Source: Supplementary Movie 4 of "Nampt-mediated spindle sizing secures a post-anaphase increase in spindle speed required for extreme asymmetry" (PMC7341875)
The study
The authors deplete the NAD-producing enzyme Nampt from mouse oocytes with a morpholino injected at the germinal vesicle stage, then film the first meiotic division live. They compare spindle size, spindle movement and division asymmetry with mock-depleted oocytes.

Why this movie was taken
It is the control (mock-depleted, injected with a control morpholino) for measurements of spindle movement around anaphase; a companion movie shows a Nampt-depleted oocyte. There is one panel with one oocyte. Green is SiR-tubulin, a dye labelling spindle microtubules, shown as a maximum projection of a confocal z-stack (50 µm deep, 3.5 µm steps) merged with a single brightfield plane in grey. Chromosomes are not shown in a separate colour. The printed clock is hh:mm relative to anaphase onset and runs from 00:00 to 00:40, with 9 frames, one every 5 min. No scale bar is given for the movie.

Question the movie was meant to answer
How do the position and shape of the spindle, and the outline of the oocyte, change with time after anaphase onset in a control oocyte, and is the spindle's speed constant?

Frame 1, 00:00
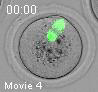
A fully grown mouse oocyte is dividing inside its zona pellucida, the glycoprotein coat that surrounds it as a pale ring. Meiosis I must separate homologous chromosomes while giving nearly all the cytoplasm to the egg and very little to the first polar body. Other work shows that the barrel-shaped spindle, built without centrioles, forms near the centre and is moved to the cortex largely by actin. Chromatin-derived Ran-GTP signals help specialise the overlying cortex, and the anaphase spindle sets where the actomyosin ring cuts. Because Nampt makes NAD, depleting it tests whether this metabolic supply affects spindle size, movement and division asymmetry; this control oocyte supplies the normal timing.

At anaphase onset, the spindle is already strongly off-centre and points obliquely at the cortex. SiR-tubulin shows its outer end just beneath the membrane and its inner end near the cell centre, so the pre-anaphase migration is over. Migration as a whole need not be: in other mouse oocytes the spindle moves a further 8-9 µm from the opposite cortex after anaphase onset, driven by formin-nucleated actin (PMC6168559). Microtubules form two dense masses with a weaker zone between them, perhaps where the chromosomes are beginning to part, though they are unlabelled and compression blurs the spindle's edges. The cortex is slightly angular over the outer pole, but neither a polar body bulge nor a furrow has formed. Dark, granular organelles cluster in the cytoplasm mostly behind the inner pole.

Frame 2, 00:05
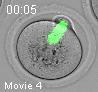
The oocyte has begun to extrude its polar body: within five minutes of anaphase onset the cortex over the outer spindle pole has become a rounded bulge. Against the zona, the spindle has barely advanced, although it has tilted a little. Instead the flanking cortex has drawn inward, with a sharp notch on one side and a shallower bend on the other, so the outer pole now sits inside the protrusion while the cell body broadens across the division axis. Probably actomyosin contracts around the spindle, shortening the cell along that axis, although neither actin nor myosin is labelled. A passive soft cap inflated by pressure is less likely: in other mouse oocytes cortical F-actin is thickest in the protrusion, and protrusion needs an intact spindle and cytoplasmic actin polymerisation (PMC6168559).

The spindle has lengthened only slightly, mainly as its inner end reached deeper, and SiR-tubulin now fills the formerly weak middle. This fits anaphase elongation with a forming midzone, though tilt could alter the projected length. The granular organelles have also shifted deeper, suggesting that the inner pole or cytoplasmic flow displaced them.

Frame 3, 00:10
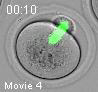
The oocyte is now closing a furrow around the spindle, turning the lopsided bulge into a distinct polar body bud. The flank that had only a shallow bend at 00:05 has folded into a sharp notch, so the cortex pinches in from both sides. The bud has widened rather than extended further toward the zona, and the cortex beside it has rounded from a straight slope into a shoulder. An actomyosin ring that ingressed first on one side and then the other would explain this.

The spindle has barely moved or lengthened, but it is slimmer, with a slight waist at the neck. Microtubule bundling by the midzone, squeezing by the furrow, or microtubule loss could each contribute. SiR-tubulin shows more of the spindle still in the oocyte than in the bud, so the furrow crosses it nearer its outer pole. So far, the cortex has remodelled faster than the spindle has travelled.

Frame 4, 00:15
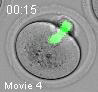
The oocyte is tightening the furrow at the base of its polar body, and the spindle is turning from a barrel into a dumbbell. SiR-tubulin now narrows to a clear waist just inside the neck, with a broader mass on either side, while the cortex on both flanks curves in toward it. This favours squeezing by the ring together with midzone bundling over general microtubule loss, which would thin the whole spindle.

The bud has become narrower and rounder as its base contracts, and the outer spindle mass now fills most of it. That mass has moved slightly outward and spread, while the inner end has stayed almost in place, so the spindle has stretched a little and bent at the neck rather than travelled as a unit. Probably the closing ring now anchors the midzone, letting the two halves tilt independently. A more even share of tubulin lies on each side, although the two compartments remain very unequal in size.

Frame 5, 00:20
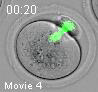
The oocyte has tightened the neck further, so the spindle now looks like an hourglass: SiR-tubulin narrows to a short waist at the polar body's base and flares on both sides. This supports ring constriction around a bundled midzone. The more saturated patch there overlies the dark cortical edge, so it need not mean denser microtubules.

The spindle is now really moving outward. Its inner end, almost stationary until 00:15, has moved away from the opposite cortex by about 3% of the oocyte's diameter, and roughly half of the tubulin signal now lies beyond the neck. The outer half has also swung sideways and fanned out, which brings the two halves nearly into line, with little net change in length. The polar body has widened and flattened against the oocyte, and one flank of the cortex has rebounded slightly into a smoother curve. That rebound is smaller than the shift of the inner end, so cortical rounding alone does not explain the spindle's movement. A push from behind is possible, since other work reports actin-driven spindle displacement after anaphase onset (PMC6168559), but actin is unlabelled. Granular organelles have spread back toward the inner spindle pole, perhaps following the cytoplasm as it flows in behind.

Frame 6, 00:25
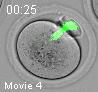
The oocyte now holds its main outline almost still while the spindle keeps moving through the narrow neck, as expected late in cytokinesis. Its inner end has drawn toward the cortex by a further 4% of the oocyte's diameter, the largest step so far, and about 60% of the SiR-tubulin signal now lies in the polar body. In the polar body, the microtubules have spread into a broad fan that reaches the far membrane and leans to one side, while the inner half has slimmed. Probably the outer microtubules splay against the small compartment's wall, although compression makes the fan's edges unreliable.

Because the neck has hardly moved, the inner half has shortened as its end approached it. Travel of the pole and loss of microtubules from that end could both contribute, and unlabelled chromosomes leave this open; in another control oocyte from this study, with labelled chromosomes, the inner chromosome mass does move toward the cortex in anaphase. The outer half continues the same sideways swing as before rather than bending afresh. The polar body has shifted toward the same side, with a small fold or bleb at its other edge, perhaps because it is still settling under the zona. Microtubules still span the neck, so nothing here shows that abscission has occurred.

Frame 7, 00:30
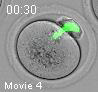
The oocyte's spindle has slowed abruptly: after the large step before 00:25, its inner end and centre have shifted by 1% of the oocyte's diameter or less. The cortex runs in an almost continuous curve up to the neck from both flanks, which fits a ring that is already far constricted. SiR-tubulin crosses the neck at about the same width as at 00:25, so the midzone bundle shows no further narrowing and abscission is not shown.

The two halves continue to diverge. The inner half is slimmer and its dense part ends a little nearer the cortex, leaving a ragged, faint edge; because that faint edge has hardly moved, this probably reflects microtubule loss more than travel, though compression blurs it. In the polar body, the microtubule fan has flattened and leans further sideways along with the body, which has slid slightly along the oocyte surface. The fold at its other edge is less prominent, favouring settling under the zona. Most of the change is now pivoting and redistribution of microtubules, not displacement of the spindle.

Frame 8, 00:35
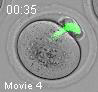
The oocyte has settled into late cytokinesis: its outline and neck are almost fixed, and most of the change is in the microtubules. The inner spindle half looks paler and grainier, and its faint end lies at most slightly nearer the cortex than before. This continues a steady decline: the tubulin signal inside the oocyte is now only about 30% of its value at 00:05, while the signal beyond the neck has roughly doubled. Movement of the spindle into the polar body accounts for part of this, but the spindle has barely moved since 00:25, so depolymerisation of the inner half is probably contributing. Another control oocyte from this study, with labelled chromosomes, supports this: its inner tubulin fades while the inner chromosome mass stays in place.

The polar body keeps its size and now has a clearer, smoother outline, probably as its cortex rounds up beneath the zona. Its microtubule fan stays dense, and weak signal now reaches further along the far wall on the side toward which it leans. Spindle displacement is minimal, in keeping with a slow phase after the faster movement before 00:25. Tubulin still meets at the neck, so abscission remains unproven.

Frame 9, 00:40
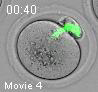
The oocyte ends the movie in a slow phase of late cytokinesis, with its outline, neck and inner spindle end almost unchanged. The inner half looks a little denser again, but its signal is still only about a third of the 00:05 value, so this small rise does not reverse the loss.

The clearest change is in the polar body, where strong SiR-tubulin now curves along the far wall into the side toward which the fan leans. Probably microtubules are growing or sliding along the wall of this cramped compartment. About 70-75% of the tubulin signal now lies beyond the neck. The granular organelles remain deep in the oocyte, well behind the inner half.

Spindle movement was therefore not constant. The cortex remodelled first around a nearly stationary spindle; measured from the opposite cortex, the inner end moved only about 1% of the oocyte's diameter by 00:15, about 7% between 00:15 and 00:25, and about 3% afterwards, part of which may be microtubule loss. The outer half meanwhile swung steadily about the neck. The division is clearly asymmetric, but microtubules still reach the neck from both sides, so abscission is not shown.

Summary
A mouse oocyte divides unequally by cutting around an off-centre spindle, so the egg keeps nearly all the cytoplasm. Other work credits actin with moving the spindle, both before and after anaphase onset (PMC6168559), and actomyosin with the furrow; neither is labelled here. At 00:00 the spindle already lay obliquely with its outer end beneath the cortex, so pre-anaphase migration was over. By 00:05 the cortex over that pole had bulged and the flanks had drawn inward, one sharply. By 00:10 both sides pinched the spindle, making a polar body bud. SiR-tubulin narrowed to a waist at 00:15 and an hourglass by 00:20, probably through ring constriction and midzone bundling. Between 00:15 and 00:25 the spindle made its main outward move, with its inner end approaching the cortex. Meanwhile the outer half fanned out and swung steadily sideways with the polar body, and the inner half lost most of its tubulin signal. From about 00:25 the oocyte's outline and neck were nearly fixed and the spindle slowed. At 00:40 microtubules still met at the neck, so abscission was not shown.

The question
The movie answers this partly. The spindle changes from an off-centre barrel (00:00) to a slim rod crossing the furrow (00:10), an hourglass (00:20) and two unequal, bent halves (00:30 to 00:40). The oocyte goes from nearly round to a body with a bulge (00:05), then a small polar body; the body shortens along the division axis by about 5% and broadens across it by a similar amount, almost all by 00:10. Spindle speed is not constant but slow, then fast, then slow. Measured from the opposite cortex, the inner end moves about 1% of the oocyte's diameter in the first 15 minutes, about 7% from 00:15 to 00:25 and about 3% in the last 15 minutes; the centre of the labelled spindle follows the same order (about 5, 8 and 2%). The early bulge therefore owes more to the cortex drawing inward than to spindle travel. Another control in this study, with labelled chromosomes, shows its inner chromosome mass moving toward the cortex until about 00:20 and then stopping, so the travel is probably real, although its timing differs. Five-minute sampling, a projected spindle, blur and no scale bar prevent exact speeds, late shifts of the inner end may be microtubule loss, and one control cannot show what Nampt does.

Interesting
First, the furrow folded sharply on one flank by 00:05 and on the other by 00:10. The oblique spindle may activate the nearer cortex first. I am fairly sure of the order in this plane, but not of the cause; three-dimensional imaging of myosin and membrane across spindle angles would test it.

Second, the spindle halves diverged: from 00:05 to 00:35 the tubulin signal inside the oocyte fell to about 30% while that beyond the neck roughly doubled, and by 00:40 the outer half curved along the polar body wall. Travel through the neck, confinement and lower microtubule stability in the egg might all contribute. I am confident of the trend but less so of the exact amounts, given saturation and compression; tracking EB3 comets and photoactivated tubulin in each half would help.

Third, granular organelles shifted away from the inner pole as the bulge formed, spread back toward it by 00:20 and drifted deeper again, staying mostly in the oocyte. Cytoplasmic flow may help retain them in the egg. My confidence is low, because one brightfield plane cannot exclude focus changes; labelled organelles and tracer beads imaged in three dimensions, with and without myosin inhibition, would test it.

